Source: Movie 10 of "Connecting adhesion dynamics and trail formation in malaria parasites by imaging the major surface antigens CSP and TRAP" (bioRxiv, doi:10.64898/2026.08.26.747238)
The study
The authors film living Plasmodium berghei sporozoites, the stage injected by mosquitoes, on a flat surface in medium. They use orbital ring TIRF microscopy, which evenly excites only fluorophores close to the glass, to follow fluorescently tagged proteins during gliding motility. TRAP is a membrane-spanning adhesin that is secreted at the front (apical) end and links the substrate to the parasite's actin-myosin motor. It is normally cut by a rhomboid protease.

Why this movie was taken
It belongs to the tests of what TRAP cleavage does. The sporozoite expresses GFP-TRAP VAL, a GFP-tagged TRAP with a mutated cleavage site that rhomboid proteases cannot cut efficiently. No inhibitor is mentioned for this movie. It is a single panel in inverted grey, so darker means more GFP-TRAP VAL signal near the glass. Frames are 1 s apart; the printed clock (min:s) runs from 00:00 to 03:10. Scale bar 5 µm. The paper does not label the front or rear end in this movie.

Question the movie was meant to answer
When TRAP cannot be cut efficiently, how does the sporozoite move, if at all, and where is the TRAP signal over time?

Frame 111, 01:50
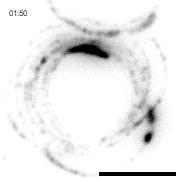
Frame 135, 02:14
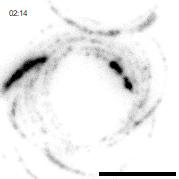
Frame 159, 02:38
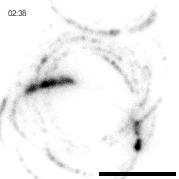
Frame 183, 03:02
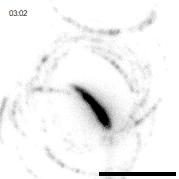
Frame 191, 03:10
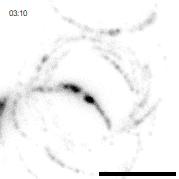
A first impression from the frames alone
Rear holds may be inherited: the rear stalls where the front itself gripped one body length earlier. Seen: at 02:14 the rear patches sit within the stretch the front occupied at 02:10 and hardly move until 02:19; at 03:05-03:10 they sit near the front's 03:02 position. The notes mention this only for the last hold. Inference: uncut TRAP bonds formed under the front may stay fixed on the glass as the body slides over them, so the rear must break them on arrival. A strong front grip would then programme a rear hold about a body length later, giving a delayed feedback that could produce the alternating slow and fast phases. On a loop the rear always follows the front's path, so chance overlap is likely unless tested, and front slowing could explain both events.

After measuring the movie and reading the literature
Parasite's tail stalls are not clearly place-inherited
In the one malaria parasite filmed, front and tail slow down together, and the tail's stalls are not reliably tied to places where the front had been slow, because the tail retraces the front's track almost everywhere.

First, what is missing: there is one VAL cell, its true tail tip is unlabelled, and no bond or force was measured. The cause of the stalls is therefore untested. The place tests that could be run came out weak and depend on how the slow speed trend is handled.

The first reader proposed that uncut TRAP turns a strong front grip into a rear stall one body length later. The sight behind it is real in 2 of 3 named events: after slips ending at 02:12 and 03:04 the rear doublet slows where the front patch had been seconds before. The third fits poorly. But the rear retraces the front's path, and the doublet lies inside an earlier front footprint in 22 of 22 slow frames and in 108 of 115 others. The overlap alone says almost nothing.

I tracked both ends. Speeds co-vary at zero lag (r=0.90, n=126), and the front was also slow in 13 of 17 slow rear steps against 4 of 94 others. A stuck rear could itself stop the front, so the deciding question is place. The front had been slow at the same spot in 3 of 23 slow rear steps against 11 of 113 others, with r=0.18 raw and 0.03 detrended. In both main events the front sped through the later hold centre, its own slow centre lying 2.1-2.5 um behind.

Some measurements lean the other way. In all 3 chosen events the rear slowed on its next step after nearing the front's slow centre. At five unusually slow front spots the rear was somewhat slower than elsewhere (0.89 against 1.32 um/s). One micrometre behind the doublet r reaches 0.33 (P<0.01), or 0.16 detrended (P=0.05). It falls to 0.07 given same-time front speed, and late subsets behave alike. Simulation shows that weak-to-moderate inheritance could give such raw values. It is neither established nor excluded. The proxy in three other movies was uninformative.

The best account is whole-cell stick and slip with late slowing. Rear-limited release is plausible from published work, not shown here. The source paper shows TRAP sites passing from front to rear, and suggests that poorly cleaved cells halt until the rear pulls free. Its stills of this movie end before the holds, and its supplement shows that VAL cells are slower. The nearest earlier paper already describes rhomboid-site mutants advancing one sporozoite length, sticking at the posterior end and repeating. Only the position test is added, and it does not establish the proposed memory.

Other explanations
1. Front grip inherited by the rear one body length later (about 15%). For: substrate-fixed TRAP sites pass from front to rear in cleavable cells (source Fig 4C); 3/3 chosen events slow just after nearing the front's slow centre; r=0.33 at 1 um behind the doublet. Against: 3/23 vs 11/113 at the same spot; partial r 0.07 given same-time front speed; no relation in fr 1-61 (r -0.09 to 0.03). Caution: if a stuck rear stops the front, removing same-time speed also removes part of a true effect. Simulated coupling 0.3, 0.5, 0.7 gave mean r 0.19, 0.29, 0.45, so the raw values do not exclude weak-to-moderate coupling; they cannot be told apart from the slow trend.
2. Slow decline in speed makes both passes slow (about 75% as a contributor). Mean front speed 1.72, 1.74, then 0.94 um/s; the place correlation shrinks on detrending.
3. Poor front contact (about 20% as a contributor). For: front absent or faint in fr 62-64 and 91-96 during slow rear motion. Against: strong front contact in fr 134-140.
4. Artefact of repeated frames or drift: no duplicates; old trails stay in place by eye, drift not measured.

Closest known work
Nearest: PMC3406075 (Ejigiri 2012; passages read): rhomboid-site mutants 'could move the length of a sporozoite but then appeared stuck at their posterior end, eventually disengaging and moving forward another sporozoite length only to become stuck again'. Same mutation, same body-length stall cycle; no fluorescent TRAP, no test of front position. Left as new: only the position test made here, which does not establish inheritance.
PMC12884444 (passages read): traction largest at the rear; speed peaks follow drops in peak force; wild type and tlp(-), not VAL.
PMC12583564 (passages read): turnover defined as a site forming at the anterior, moving to the posterior, disassembling; CSP mutants, no speed feedback.
Munter 2009 is known only as a reference in PMC12884444; not opened.

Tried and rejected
Needed tests that could not be run: many VAL cells; a labelled tail tip; bond lifetime or force under the front. Run: same-place speed, offset scan -3 to +6 um, circular-shift null, occupancy and patch area as grip proxies, simulated positive control, per-window split, body-length lag in movies 6, 7, 13.
Raw hints for the first reader's idea, not trend-corrected: log rear speed vs front occupancy r=-0.29, P=0.0007; vs front patch area r=-0.19, P=0.02. Occupancy did not differ between slow and other frames. A time-offset value of r=0.70 at +4 front frames is contamination by the same-time relation. Front/rear swaps at fr 42 and 77 were corrected before a check.

